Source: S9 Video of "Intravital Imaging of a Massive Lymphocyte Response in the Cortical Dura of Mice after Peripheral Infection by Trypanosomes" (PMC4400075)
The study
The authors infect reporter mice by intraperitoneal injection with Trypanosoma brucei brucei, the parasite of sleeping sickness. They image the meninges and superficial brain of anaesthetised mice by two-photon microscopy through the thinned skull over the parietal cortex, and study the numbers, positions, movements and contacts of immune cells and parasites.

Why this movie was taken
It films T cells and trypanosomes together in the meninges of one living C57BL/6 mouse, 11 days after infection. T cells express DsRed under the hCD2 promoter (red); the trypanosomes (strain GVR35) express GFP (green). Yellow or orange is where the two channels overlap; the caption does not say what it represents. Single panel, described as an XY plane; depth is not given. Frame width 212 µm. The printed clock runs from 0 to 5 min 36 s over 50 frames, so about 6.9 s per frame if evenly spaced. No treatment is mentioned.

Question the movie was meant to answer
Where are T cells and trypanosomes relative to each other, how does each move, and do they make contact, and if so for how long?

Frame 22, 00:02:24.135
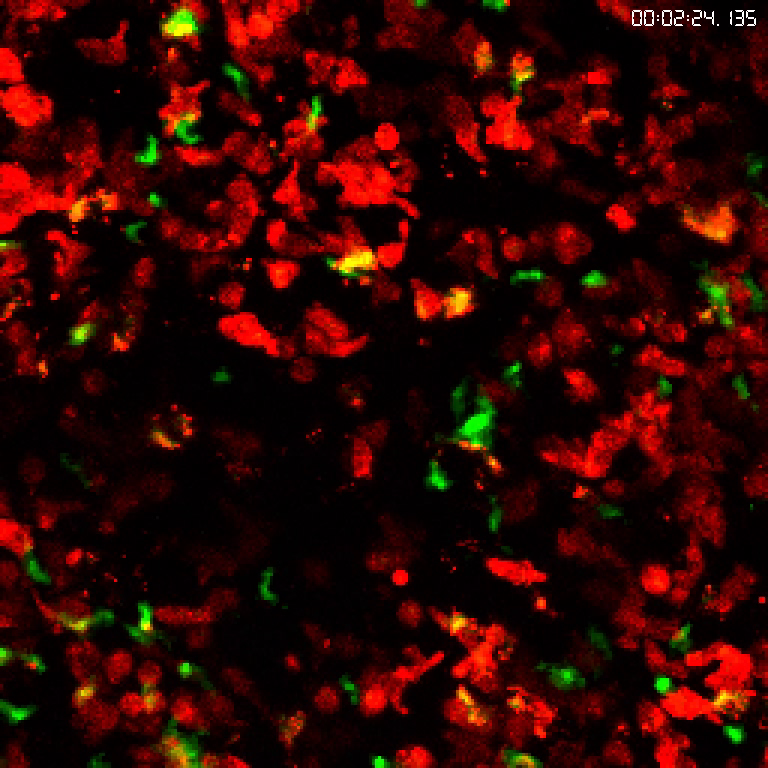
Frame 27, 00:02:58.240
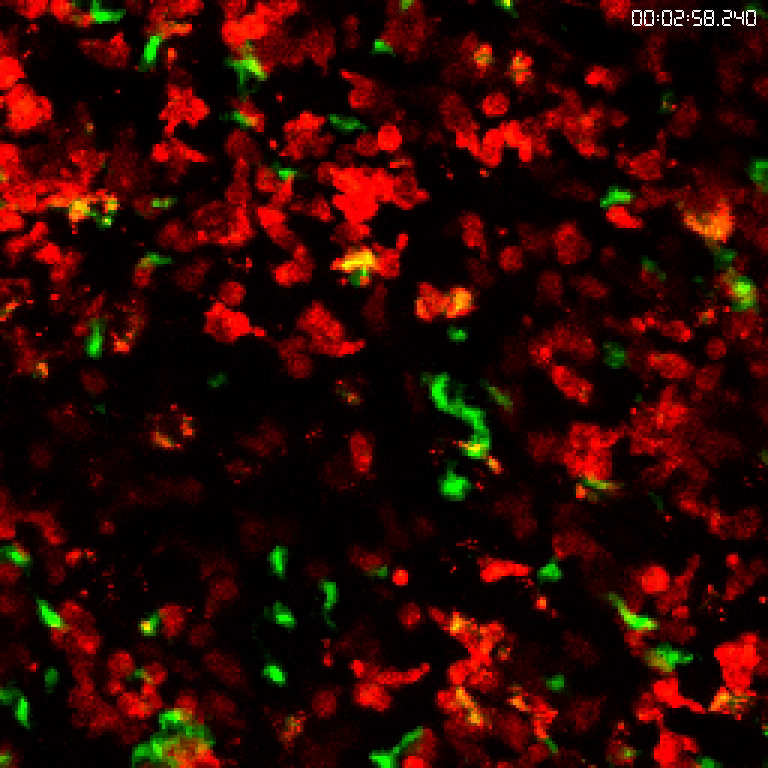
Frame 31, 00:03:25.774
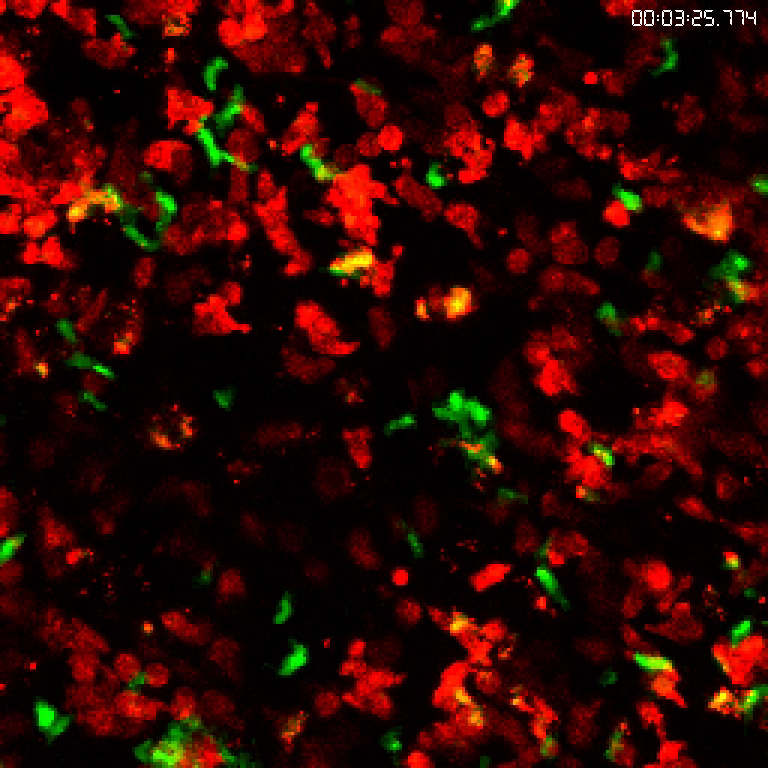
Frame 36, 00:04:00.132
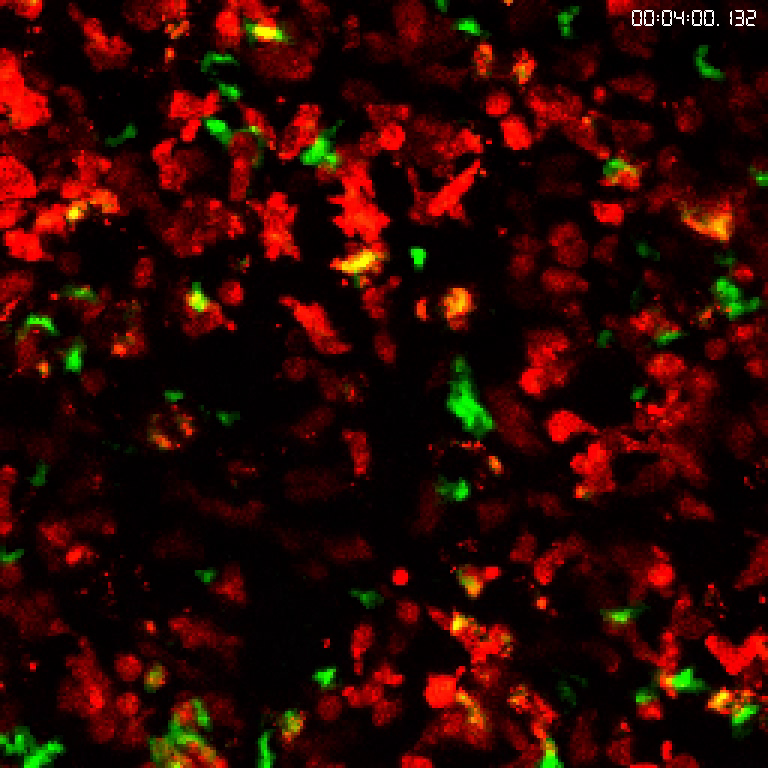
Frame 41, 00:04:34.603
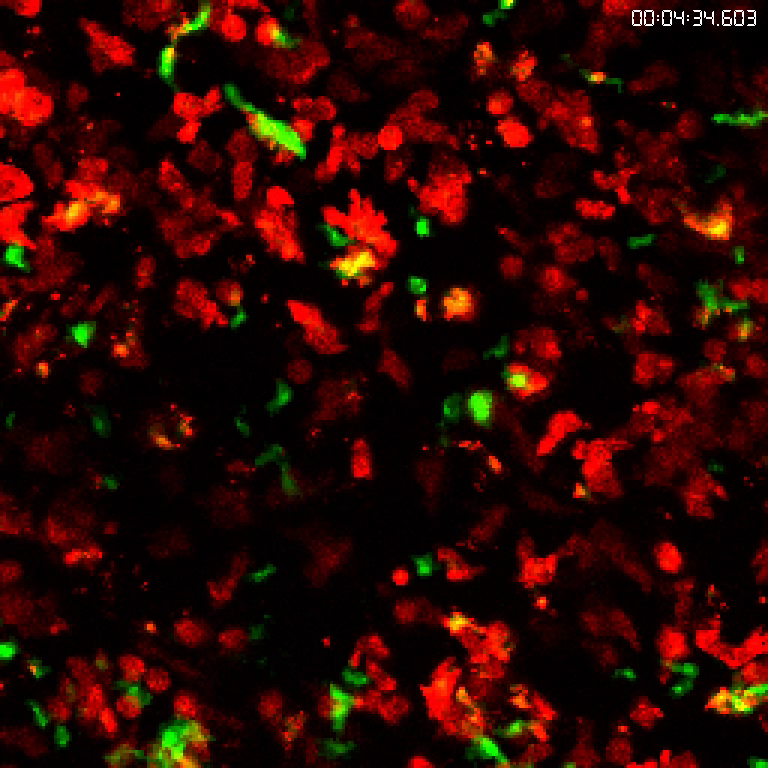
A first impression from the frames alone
A T-cell mass settles on a double-signal body and changes from block to comb to branched shape without leaving. In frames: DsRed cells draw into a compact mass above the fixed body (22-27). The mass extends down to it (29-38), develops a comb-like edge, then resolves into a few antler-like arms (43-50). Its base stays beside the body for roughly two minutes or more while neighbours crawl away. Known: T cells slow or arrest on antigen-presenting cells, whereas crawling T cells usually have one front and one tail. Inference: the longest-lasting T-cell interaction here may be with a parasite-associated host cell, not a free trypanosome. Several overlapping T cells could also give a branched outline.

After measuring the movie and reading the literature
A changing T-cell clump drifts beside a fixed body
In the inflamed brain covering of one infected mouse, one clump of T cells draws up to a fixed yellow-orange body and changes from a block to a branched shape, but there is no sign that T cells stay longer beside this body than at equally crowded spots.

Tests that this claim needs and lacks come first: depth, cell counting without saturation, host-cell identity, T-cell activation, and object dwell with body signal removed. What follows concerns one mass beside one body in one movie.

The dura is packed with bright T cells 11 days after infection, with trypanosomes swimming through. The shape sequence is real. A string of bright cells draws together in frames 17-25, descends, shows a toothed edge around 32-37 and becomes a branched bar by 41-50. Drift is negligible, and a row-shift test that detects an imposed shift finds none. The outline peaks at 207 um2, loses an upper strand at 38-39, and lengthens to 28-30 um. Compact objects have median areas of 25-30 um2, so the early mass is probably several cells. The antler could be one stretched cell or a few; saturation prevents a decision.

Settling is weaker. The mass lies within about 1.4 um of the body core for most of the last 130 s, but contact is unresolved. It still moved in frames 35-43, at 7.2 um/min, or about 5 without the centroid jump from the lost strand; only the final 48 s is near rest.

Do T cells stay longer beside bodies? Around this body, persistence at 21, 62 and 124 s was 0.63/0.31/0.24 against 0.67/0.37/0.20 at 97 equally crowded sites. The mass kept 30% of its footprint, near the 26% median of large objects away from bodies. Among 14 bodies, 7 exceed the random median at 124 s. Three results point the other way: without close matching, body shells are redder (0.17 against 0.10) and hold more long-lived red pixels (0.10 against 0.04), and objects touching bodies keep 59% of their footprint, with body signal included. So a special dwell is unsupported at this body, not disproved for bodies in general.

The body stays fixed for 50 of 50 frames. Its flickering green edge suggests an attached parasite, but 3-6% of random rings do as much.

The source paper already reports T cells beside CD11c+ cells for minutes to over 20 min, and stop-and-go motion. Leishmania granulomas give an antigen-controlled parallel. None of the four movies opened allows a repeat.

Conclusion: seen, a clump changes shape and lies beside a body; untested, contact, cell number and cause. Most likely this is ordinary T-cell traffic in a crowded infiltrate.

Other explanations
1) True prolonged contact with an antigen-presenting or parasite-laden host cell, about 20-25%. For: about 130 s adjacency and late rest; more red and long-lived red near bodies before close matching; touching-object footprint 0.59 against 0.26, biased; the paper reports dendritic-cell contacts of minutes to over 20 min. Against: this one body is ordinary among matched sites; the mass moved while adjacent; body identity is unknown. 2) Mass and body at different depths, about 10-15%: cannot be excluded; Z resolution several microns. 3) Drift or scan jitter: rejected above about 1.7 um; smaller local distortion untested. Separate question: the antler may not be a T cell (about 10%). Its green/red ratio of about 0.05 is unlike the fixed bodies' 0.29-0.63, so it is not one of them; that does not prove it is a T cell.

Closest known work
PMC4400075 (source, opened): nearest; T-cell stops and dendritic-cell contacts in the same tissue, with a CD11c reporter and longer films. Left as new: only the description of one clump turning branched beside one unidentified body. PMC2837408 (opened, passages): Leishmania liver granulomas, including hCD2 DsRed mice; contacts of T cells with infected Kupffer cells depend on cognate antigen; it has host-cell identity and an antigen control, both absent here. PMC5595162 (opened, passages): methods review by the same group, T cells and trypanosomes coexisting in the dura; no such clump in passages read. Titles or abstract openings only: PMC2700268 (T cells slow with cognate antigen in Toxoplasma infection), PMC4643016 (perivascular T-cell arrest in experimental cerebral malaria).

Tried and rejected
Drift and row jitter as cause of the comb (imposed shift detected). First circular-annulus dwell test: median persistence 0.72/0.55/0.46 around bodies against 0.57/0.32/0.18 at random sites, but body signal was included; with body pixels removed, 0.67/0.31/0.19 against 0.64/0.34/0.20. The occupancy and long-run excess near bodies remained. Object footprint test favours bodies but includes body red. Tethered-parasite test suggestive, weaker against random rings. Withdrawn from my first version: a 198 um2 irregular object at frame 46 as an independent example, because its area equals this mass plus the body (positions not printed); the four objects over 110 um2 at frame 11 also have unprinted positions, so they show only that large irregular outlines occurred before the mass formed. Also withdrawn: that a whole cell was shed; only a separating strand is seen.

